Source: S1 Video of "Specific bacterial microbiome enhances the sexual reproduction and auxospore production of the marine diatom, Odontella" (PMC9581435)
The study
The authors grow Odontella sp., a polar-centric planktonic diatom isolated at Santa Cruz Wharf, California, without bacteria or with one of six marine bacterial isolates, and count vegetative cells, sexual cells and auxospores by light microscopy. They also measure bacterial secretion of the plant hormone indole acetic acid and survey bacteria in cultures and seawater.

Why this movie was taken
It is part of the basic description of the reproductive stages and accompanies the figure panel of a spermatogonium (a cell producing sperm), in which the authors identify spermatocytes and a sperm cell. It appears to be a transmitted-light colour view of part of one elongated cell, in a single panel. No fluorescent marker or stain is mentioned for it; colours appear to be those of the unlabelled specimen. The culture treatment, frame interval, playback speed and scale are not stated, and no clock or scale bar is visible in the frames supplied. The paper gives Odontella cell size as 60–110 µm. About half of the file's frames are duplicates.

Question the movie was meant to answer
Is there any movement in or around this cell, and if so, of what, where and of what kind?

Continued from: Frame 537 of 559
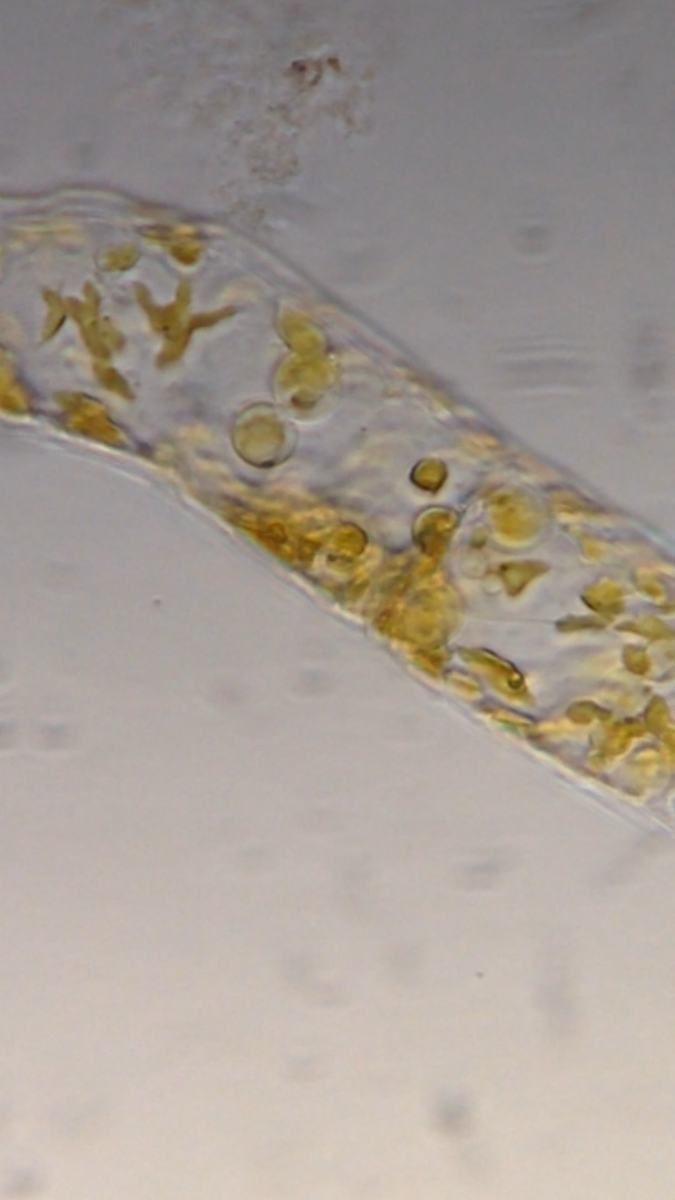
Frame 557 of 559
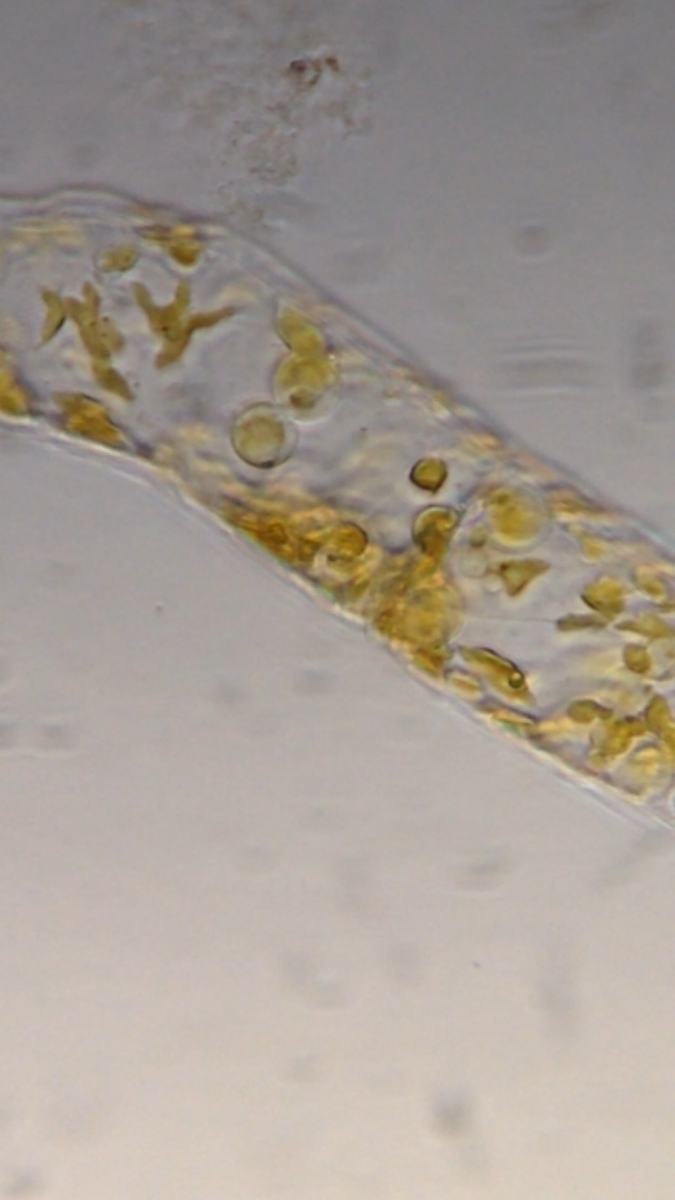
The cell ends the movie with its plastids where they began and no streaming detected. The triangular plastid and its vesicles and the spindle-shaped plastid with its droplet stay put. The fine line remains straight, as a cytoplasmic strand or inactive filament would. The clear-rimmed body has stopped, and the granule on its lower rim has nearly stopped too. The body now lies about a tenth of its diameter farther from the crowded plastids than at the start, with its clear gap turned toward the paired bodies.

In the medium, the distant speck moves back toward the cell, while the one near the wall shifts roughly the opposite way, mostly along the wall. This again favours independent Brownian motion over a shared current.

Overall, the movement seen is slow and small: one rounded body creeps and turns, another shifts its pigment, a strand sways once, and specks wander outside. Swimming, flagellar beating, streaming and sperm release were not detected, so the movie supports neither a motile sperm nor a firm judgement of whether the cell is alive.

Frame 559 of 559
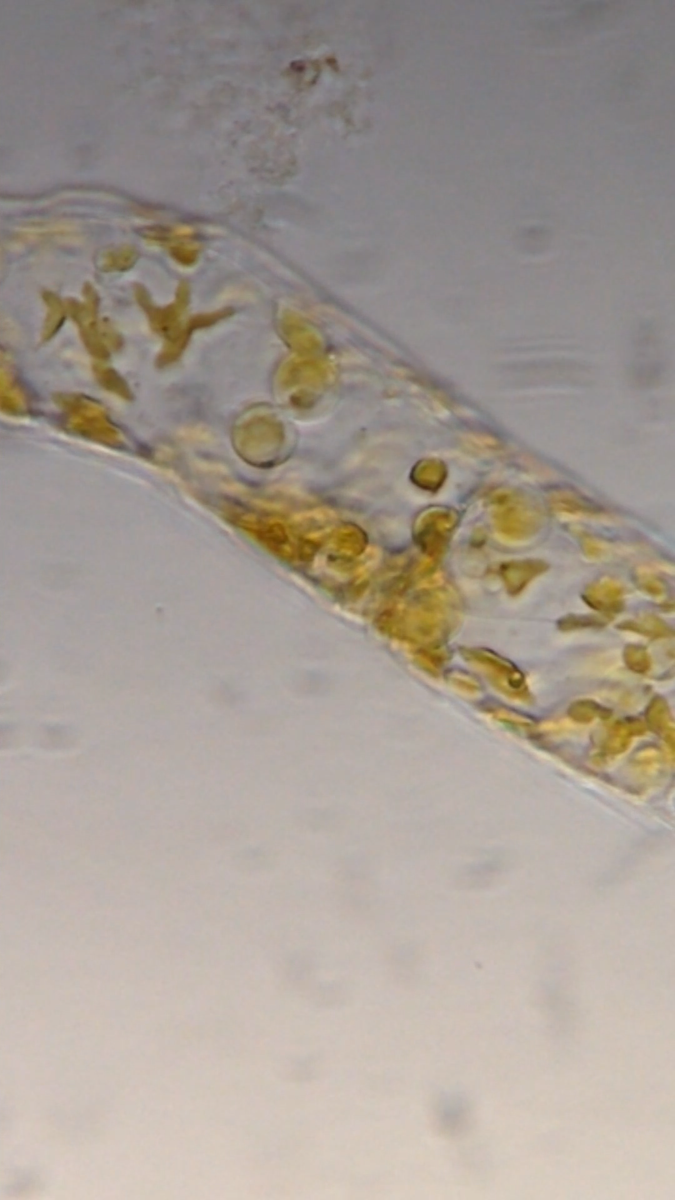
The cell shows no change over these last frames, an interval too brief to reveal slow transport. The clear-rimmed body and its granule rest. The speck in the clear interior, the plastids and the fine line also hold their places, and the two specks in the medium shift no more than flicker.

The earlier conclusion therefore stands: the movement detected in and around this cell was slow and small, with reversals in most of it, and probably passive. Brownian motion accounts well for the specks outside; the creep and turning of the clear-rimmed body could be Brownian motion, gentle flow or both. If the rounded bodies are spermatocytes, as the authors identify in this cell, they show no motility here; spermatocytes that have not yet formed sperm would look this way, and so would plastid-filled residual bodies or an inactive or deteriorating cell. Seeing a flagellum beat or a sperm leave the wall would be needed to show motile sperm.

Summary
In centric diatoms generally, sex restores cell size: spermatogonia form spermatocytes, and meiosis yields flagellated sperm. The authors call this cell a spermatogonium. The part of its silica wall in view stays closed, enclosing scattered branched plastids, a crowded plastid mass and rounded bodies that may be spermatocytes. From frame 1 to 559 most plastids keep their places and no streaming is detected.

The clearest internal movement is in one clear-rimmed body. It creeps away from the crowded mass, pausing near 211–273 and 353–383 and stopping near 500, by about a tenth of its diameter in all. Its pigmented content turns slightly one way until about 160–200, then back by more than ten degrees. A granule on its lower rim does not jiggle; it slides slowly toward the small dense body (about 310–350) and then the other way (about 380–559). In the lower paired body, the dark pigment shifts by about 8% of the body's diameter by 295 and partly returns. A fine line sways sideways between about 295 and 450. In the medium, two specks wander independently, one ending nearer the cell, the other displaced mainly along the wall. Elapsed time is unknown, so these are frame numbers only.

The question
Partly answered. There is movement, but it is slow and small. Inside, one clear-rimmed body creeps and turns (157, 241, 325, 453, 519), a neighbour's pigment shifts (193, 295), and a strand-like line sways (325, 453). Outside, two tiny specks wander with reversals; their mean squared displacement grows in proportion to the interval, and at the same rate for both, as Brownian motion predicts. The body's creep is steadier than a random walk, so gentle flow or rolling may contribute. Swimming, flagellar beating, streaming and sperm release were not seen, and no part of the interior moves rapidly. Flagella cannot be resolved and the frame interval is unknown, so the movie neither confirms motile sperm nor excludes a weak flagellum.

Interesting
1. One clear-rimmed body creeps and turns while its neighbours hold. It may be a protoplast coming free, or a vesicle drifting in a deteriorating cell. I am confident of the movement, not of its cause. Timed recordings with membrane, DNA and flagellar tubulin labels would distinguish these.

2. A fine straight line joins the crowded plastids and a rod-shaped plastid, sways once and returns. It is probably a slack cytoplasmic strand fixed at both ends, but an inactive flagellum is possible. My confidence is high that the line is real and low on its identity. Actin and tubulin labelling, or cutting it with a laser to look for recoil, would test this.

3. Pigmented round bodies need not be spermatocytes. In Biddulphia the plastids are shed into residual bodies and the spermatocytes are colourless (PMC9447881); in Actinocyclus, too, the plastids stay in a residual body when the sperm separate (PMC3411613). The round bodies here could be residual bodies, spermatocytes or products of degeneration. I am sure of the pigment, not its meaning. A DNA stain with chlorophyll fluorescence and a viability dye would separate them.

